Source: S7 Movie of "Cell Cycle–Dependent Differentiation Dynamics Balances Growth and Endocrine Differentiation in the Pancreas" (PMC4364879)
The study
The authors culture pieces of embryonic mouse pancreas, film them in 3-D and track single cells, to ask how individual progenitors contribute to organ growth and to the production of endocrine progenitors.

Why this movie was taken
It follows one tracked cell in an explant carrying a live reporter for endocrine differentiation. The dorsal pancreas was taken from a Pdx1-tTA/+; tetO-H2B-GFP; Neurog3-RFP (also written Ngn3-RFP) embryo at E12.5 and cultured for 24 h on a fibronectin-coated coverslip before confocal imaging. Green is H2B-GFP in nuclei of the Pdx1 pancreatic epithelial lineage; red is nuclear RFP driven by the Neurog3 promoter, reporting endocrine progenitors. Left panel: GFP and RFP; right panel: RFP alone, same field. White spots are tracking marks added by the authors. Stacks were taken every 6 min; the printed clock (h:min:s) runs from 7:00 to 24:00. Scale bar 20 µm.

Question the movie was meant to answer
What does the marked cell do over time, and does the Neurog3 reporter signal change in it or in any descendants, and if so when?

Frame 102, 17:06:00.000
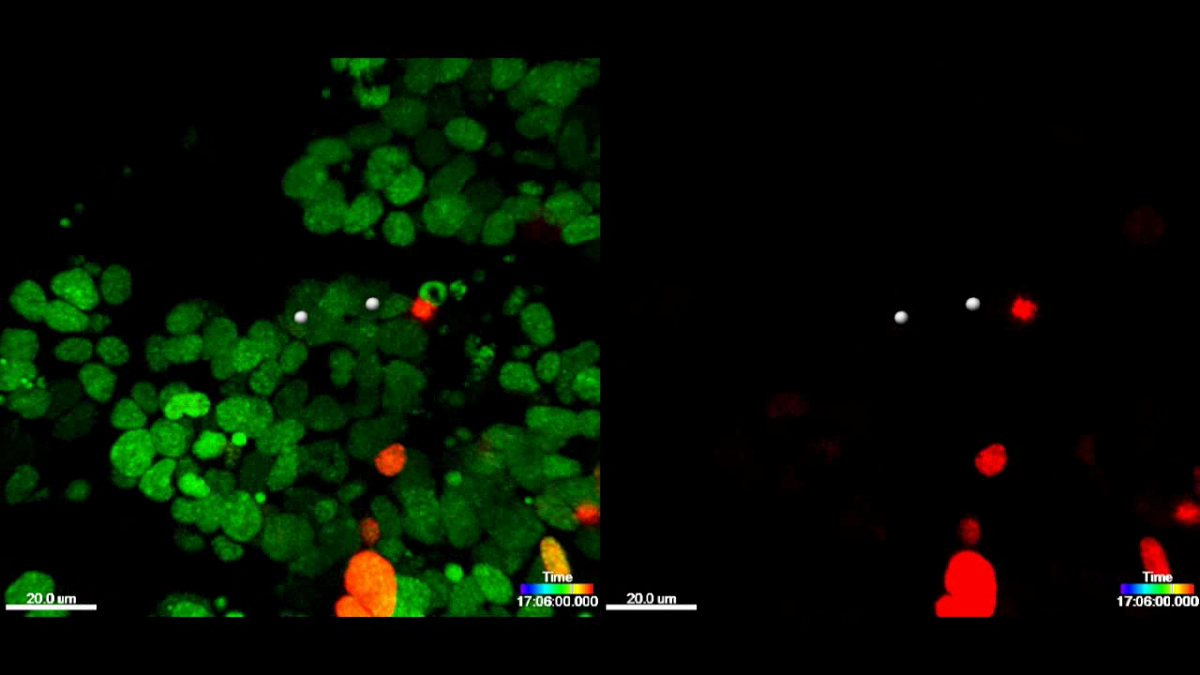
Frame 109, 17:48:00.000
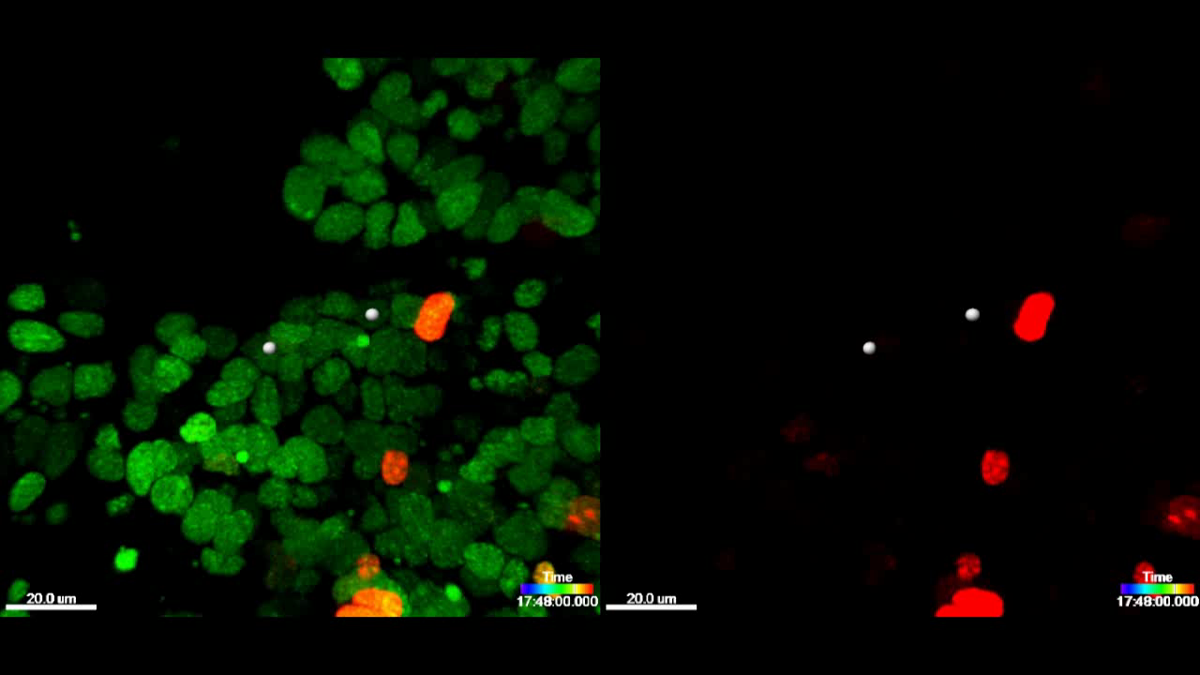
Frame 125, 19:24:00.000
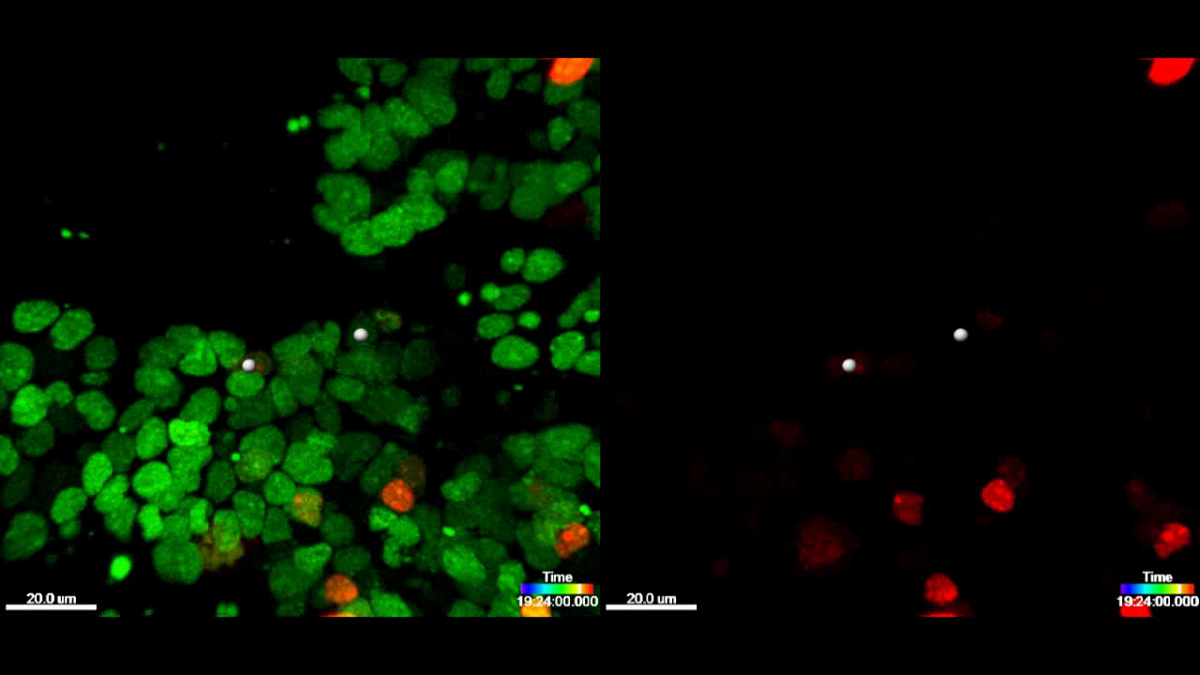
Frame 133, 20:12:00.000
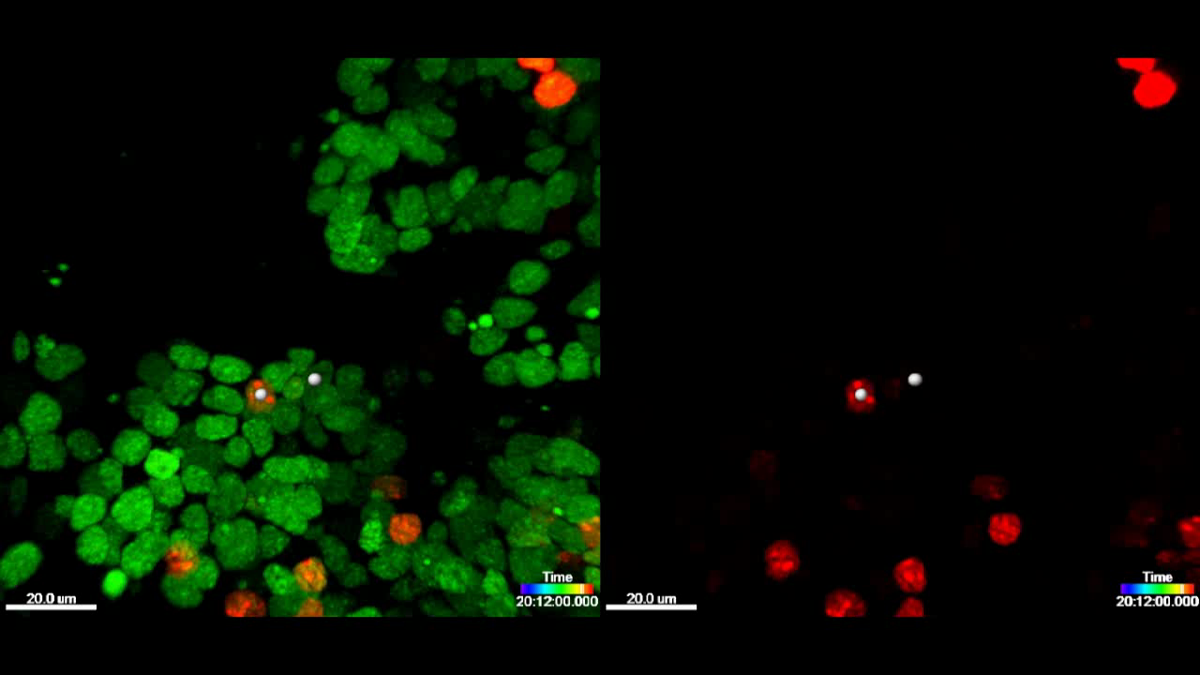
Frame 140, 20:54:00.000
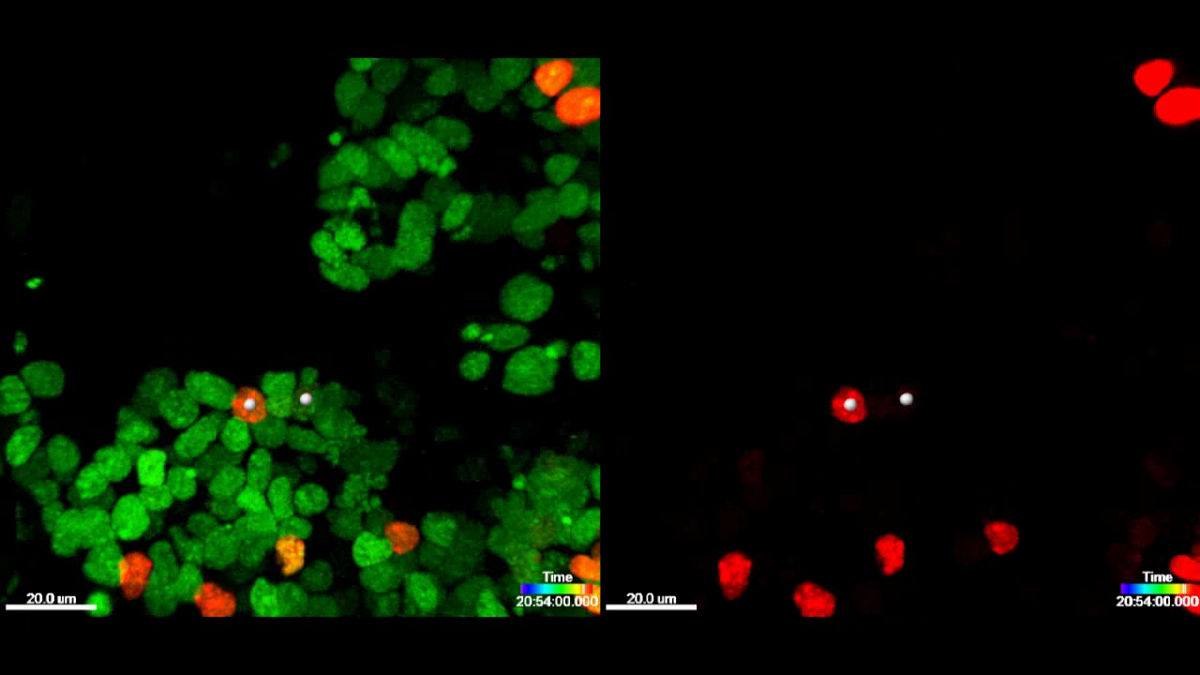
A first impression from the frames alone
A neighbour holds a low Neurog3-RFP level for about five hours while both daughters overtake it. Seen: a GFP-positive nucleus with barely visible RFP slides past the first daughter at 16:36, trails it by 6-7 µm at 18:06, lies between the sisters at 20:12 and is still weak at 21:42. Over the same period the first daughter goes from no RFP to bright, and the second has begun to rise. Established: stable RFP should accumulate while its promoter stays active, and low-Neurog3 progenitors that keep cycling are known from other work. Inference: this cell may sit in a low or aborted Neurog3 state, perhaps held down by Notch ligand on its rising neighbours, while the daughters cross a threshold. It lies so close to the daughters that they serve as a partial internal control for depth. Partial depth offset, or inherited RFP without current promoter activity, could also keep it dim.

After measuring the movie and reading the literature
A faintly red cell between two brightening sisters
In one cultured mouse pancreas, one cell beside two sister cells keeps a faint endocrine-reporter signal with no clear upward trend for about six hours while both sisters become more than ten times brighter; the movie cannot say whether it is held back, fading from an earlier signal, or a slow starter.

First, what could not be tested: three-dimensional red intensity, the endpoint stain of this particular nucleus, and Notch activity. The cause of the dim signal is therefore open, and the claim concerns 1 cell in 1 movie.

Two marked sisters arise from one progenitor and both (2 of 2) switch on the Neurog3 reporter. Beside them lies a third, unmarked nucleus with faint red. From 17:24 to about 23:24 it can be followed as it trails the first sister and then lies between the two. Nuclei of equal green brightness have almost no red, so this is not green light leaking into red.

Its net red has no significant trend, but it is not perfectly steady: windows range from 8 to 21 units. Meanwhile the first sister goes from about 3 to 249 and the second from 0.5 to 196, each passing from 15 to 120 in 0.7-1.2 h. Red covaries with green (rho 0.63), so focus and overlap contribute to the changes.

The earlier part of the original claim is not supported. The patch seen at 16:36 nearly vanishes at frames 100-102 and a patch reappears on the other side of the sister; these may be two nuclei.

What it means is undecided. The source paper shows pulses that differ several-fold in height, lag promoter activity, and end in low tails lasting hours. The whole-trace slope is shallower than the published 5.33 h half-life. Against that, the red/green ratio at frames 146-156 falls to 0.069 from 0.116, as decay would predict, and published tails flatten. A faded pulse, weak continuing output and a slow starter all remain. Notch restraint by the sisters is untested: the level was already flat before either visibly brightened, though reporter lag keeps it possible.

The paper's fixed image of this field shows no third NEUROG3-positive or RFP-positive nucleus between the sisters at printed contrast. SOX9-positive and SOX9-negative nuclei lie nearby, and I cannot say which is this cell.

Repetition is not established. Only 2 of 9 automatic dim tracks of 5 h or more stayed near their starting level, both in S6, and the linker lost this very neighbour.

The nearest paper opened is the source itself. Persistent low Neurog3 in cycling progenitors is, from memory, already described, in a paper I could not open. What is left is a modest single-cell example of known reporter heterogeneity. The deciding test is the original 3-D stack registered to the SOX9 and NEUROG3 stain.

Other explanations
The shares below and above sum to about 100% as main cause.
(1) Slow starter that would rise after 24:00: about 15%. FOR: some early traces in S5A start slowly. AGAINST: no rise in 6 h, while both daughters went 15 to 120 in 0.7-1.2 h. The movie ends, so it stays open.
(2) Depth, overlap or projection makes the trace look flat: about 20%. FOR: rho 0.63 with GFP; explants flatten and cells leave the z range (S6 Table). AGAINST: projected GFP is high and red/green has no significant trend, but that GFP may belong to a nucleus above.
(3) More than one nucleus within frames 105-165: about 8%. The link across frames 100-104 is about 50% doubtful, and is dropped from the claim.
(4) GFP bleed-through or compression halo: about 1%, apart from frames touching a daughter (144, 148), which were dropped.
(5) RFP inherited from a dividing RFP+ mother: about 1%; no division of this cell was seen and only 3 such divisions are tabulated.
Notch inhibition by the sisters is a possible cause of the weak-output reading, not a separate level (about 5-10% of total). FOR: the cells lie next to each other in projection. AGAINST: the level was already flat at 17:24-18:36, before visible rise in the daughters. RFP lags EYFP by 4.7 h, so timing does not exclude it. No Notch readout exists.

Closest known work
Nearest paper opened: PMC4364879 (source; passages, figures, supplements as listed, not read end to end). Same: reporter, variable pulse height, long low tails. Left as new: one filmed cell with weak, trendless RFP for 6 h beside two rising sisters; no new mechanism.
Not opened: Bechard et al. 2016 (low-level Neurog3 marks a long-lived mitotic endocrine-biased pool), recalled from memory; exact-title search missed it and my guessed id PMC5024683 is not in the open collection. If recalled correctly it already describes persistent low Neurog3, which is why I do not claim a new kind.
Abstract openings only: PMC1906762 (Delta-Notch preserves chick pancreatic progenitors), PMC9867774 (Jag1-Notch cis-interaction, Hes1 oscillation), PMC4730293 (review of Notch in pancreas). Each supplies a possible mechanism; none, in what I read, gives single-cell reporter kinetics.

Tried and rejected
Nearest-peak automatic track: jumped onto daughter halos; replaced by hand-placed positions, which adds observer choice. Frames within 5 px of a bright nucleus, including 144 and 148: dropped as halo. Apparent D2 onset at 18:30: a different dim cell passing D2's mark at frames 116-124. Bleed-through: rejected with GFP-matched nuclei. Pure 5.33 h decay: disfavoured by whole-trace slope but matched by frames 146-156. Unsupervised search for plateau and rising classes: failed its positive control, not used as evidence of repetition. Literature searches for low-Neurog3 pools: nothing directly on point.

